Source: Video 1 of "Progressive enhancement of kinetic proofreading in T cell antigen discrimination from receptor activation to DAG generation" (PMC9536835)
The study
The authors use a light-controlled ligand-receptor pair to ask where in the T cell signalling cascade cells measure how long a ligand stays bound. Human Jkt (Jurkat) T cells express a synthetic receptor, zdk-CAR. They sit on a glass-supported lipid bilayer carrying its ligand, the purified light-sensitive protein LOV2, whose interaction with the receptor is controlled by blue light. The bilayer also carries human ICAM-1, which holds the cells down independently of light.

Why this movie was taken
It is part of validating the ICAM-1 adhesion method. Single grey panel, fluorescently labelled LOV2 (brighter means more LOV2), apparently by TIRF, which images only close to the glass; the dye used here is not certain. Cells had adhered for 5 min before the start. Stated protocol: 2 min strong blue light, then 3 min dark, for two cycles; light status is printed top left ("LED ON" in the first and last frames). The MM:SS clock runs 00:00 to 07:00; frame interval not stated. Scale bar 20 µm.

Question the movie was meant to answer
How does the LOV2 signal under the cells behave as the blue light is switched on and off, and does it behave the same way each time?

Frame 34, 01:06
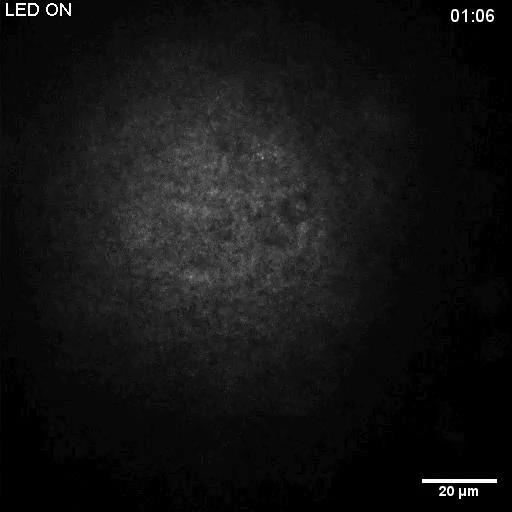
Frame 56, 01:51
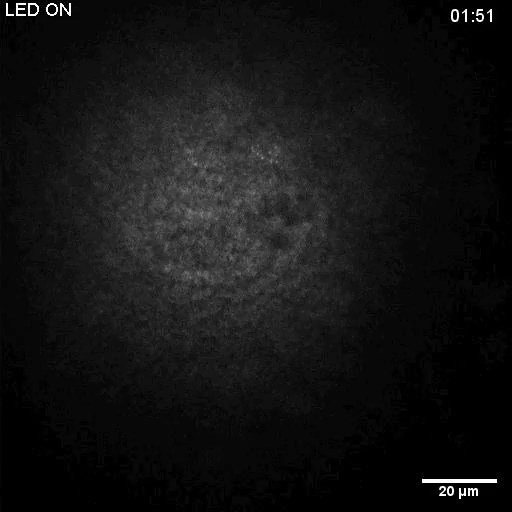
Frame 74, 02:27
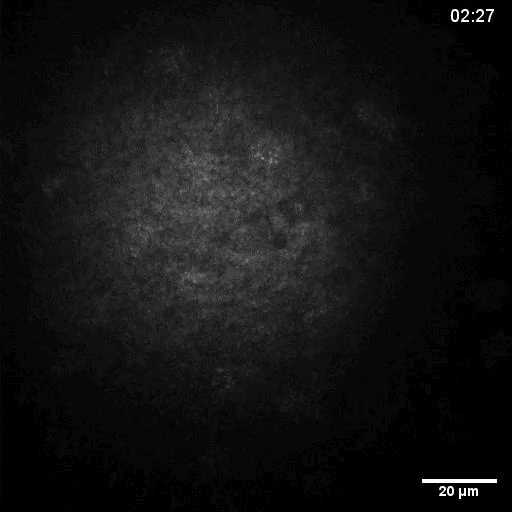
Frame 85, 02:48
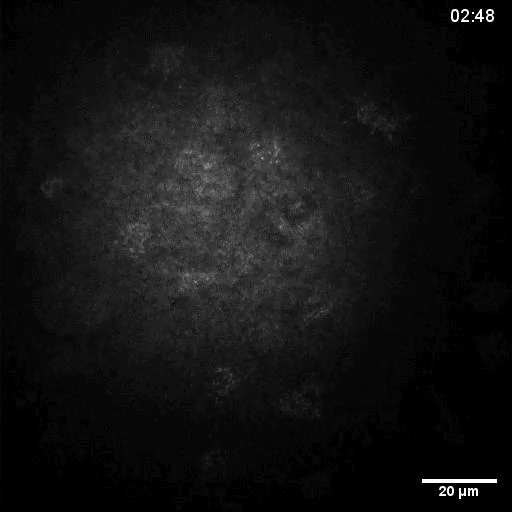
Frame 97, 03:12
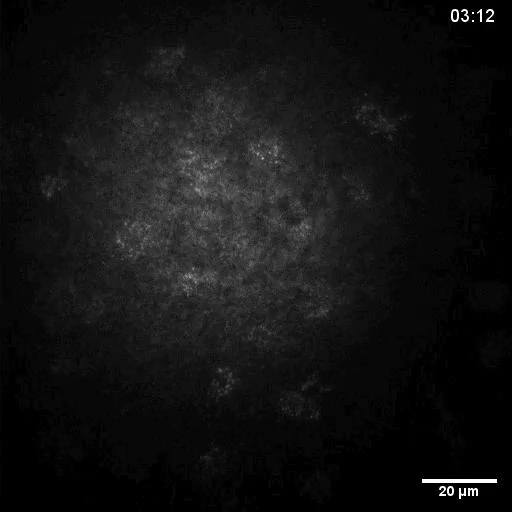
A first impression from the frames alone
One cell gains LOV2 puncta in the light, when every other contact has lost its ligand. Seen: the puncta survive both light periods and brighten within each (about 1.7-fold from 00:45 to 01:57, about twofold from 05:15 to 06:45). The haze is level or slightly falling. Late in the dark period (about 03:30 to 04:51) they dim or shift as other contacts fill, so they run partly opposite to ordinary binding. Inference, several options: internalised or torn-off LOV2 in compartments near the lower membrane; a sticky or damaged cell; or light-dead LOV2 (for example lacking its flavin) that gradually takes receptors once normal LOV2 has been released and loses them again to competition in darkness. The last option should affect all cells, so a single positive cell counts against it unless this cell has unusually many receptors.

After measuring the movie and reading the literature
One cell keeps and gains ligand in light
In one movie, 1 of 30 T cell contacts keeps a cluster of nearly stationary ligand spots that slowly brighten during both blue-light periods, when the light should strip the ligand away; the cause is untested, though trapped or taken-up ligand is the likeliest.

What cannot be settled comes first. The movie has one colour, one imaging depth and no marker of uptake or cell health, so the cause of this behaviour is untested. What follows is a secure description and a ranked guess.

Blue light should make every receptor release its LOV2 ligand. One contact in the upper centre of the field behaves differently: a small group of spots remains visible through both light periods and becomes clearer. I re-detected spots in every 15 s window so that selecting them could not create a trend. Their summed peak gains 1.25-fold in the first light period and 1.6-fold in the second. By one fixed rule, a significant rise in both periods, this is 1 of 30 contact sites; none of the other 29 and none of 101 off-contact boxes passes.

The evidence is uneven. The first gain alone would not stand out from noise in the boxes, whose largest ratio was 1.30 against the target's 1.22; three other sites rise in just one period. The first gain consists mainly of new spots, with one tracked spot fading. The second is a shared brightening of existing spots. Fits to four of these show more total light, about 1.5-fold or more, without common narrowing, so it is not simple refocusing, although this cell settling nearer the glass remains possible. Whole-contact signal rises less than spot peaks, so part may be redistribution.

Nor is the cell merely the reverse of its neighbours. In darkness it first fills like them, then dims by about 18% while most keep filling, and loses more when light returns. It carries a normal releasable part and a resistant part.

Resistance to light and near-immobility suggest trapped ligand: LOV2 pulled off with its anchor and held in folded membrane, debris or stationary compartments. A damaged cell or sticky bilayer defect is the main rival. Light-dead LOV2 should affect all contacts and does not.

The behaviour does not repeat in the two other LOV2 movies, each showing one chosen cell, whose spot signal falls and stays low. The paper does not mention it. Its Figure 2 shows LOV2 persisting after light under antibody adhesion and a range of poor responders under ICAM-1, and its lifetime analysis leaves out tracks lasting the full period. The nearest published work describes uptake and release of ligand-bound T cell receptor at bilayers in primary cells. What is new is a single contact with ligand spots that gain in light: a caution for occupancy measurements, not an established mechanism.

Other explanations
(1) Damaged or sticky contact, or bilayer defect with immobile LOV2/streptavidin, about 27%. For: single cell, fixed positions. Against: gain in both light periods plus a reversible component. Test needed: viability dye, bright-field; not available. (2) Membrane settling nearer the glass, or local focus, about 15%. For: in light 2 most tracked spots rise together after a shared dip at light-on. Against: 29 other contacts and 101 boxes do not rise twice, and widths do not shrink together, so simple refocusing is unlikely; a height change of this one cell is not excluded and would need paired widefield. (3) Autofluorescent or dye-loaded vesicles, about 5%. Against: spots follow LOV2 binding early in darkness. (4) Light-dead LOV2 filling freed receptors, about 5%. For: sign of the gain and late-dark fall. Against: should affect all contacts, and 29 of 30 do not show it; target's late-dark normalised signal 0.53 lies among central contacts, 0.32-0.70, so it is not evidently receptor-rich. (5) Noise or compression, about 3%: 0 of 101 boxes pass the same test, though light 1 alone would not exclude it.

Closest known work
Nearest, PMC9963302 (opened, keyword passages): at bilayers and APCs, ligated TCR is released in vesicles or internalised with its pMHC by clathrin-dependent trans-endocytosis. Same: ligand-bound receptor leaves the ordinary reversible state at a contact. Differs: primary mouse T cells, native TCR, longer times, no light gating; it cautions about Jurkat. What is left as new: light-resistant ligand spots that gain while light should be unbinding the synthetic receptor, in 1 of 30 contacts, cause unknown. PMC6488292 (opened, keyword passages): parent LOV2/zdk-CAR method; excludes dead or dying cells; no such spots found in the passages read. PMC6748831 (abstract only): synaptic ectosomes on bilayers. PMC8151334, PMC8231098 (abstracts only): trogocytosis reviews. PMC6054393 (abstract only): light-induced oxidation and aggregation of the LOV protein Vivid, a lead only.

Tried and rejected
Spots selected at the movie's end (inflate the gain; replaced by re-detection per bin). Whole-field drift and bleaching (drift under 0.5 pixel, haze falling: wrong sign). Normalised signal near dark margins (illumination estimate near zero, unusable). First pass on Videos 2-3 had a wrong time base; redone. Simple sharpening as the cause (fitted flux rises, widths do not shrink together). Searches for light-resistant LOV2/Zdk spots found no match; they cover titles and abstracts only.

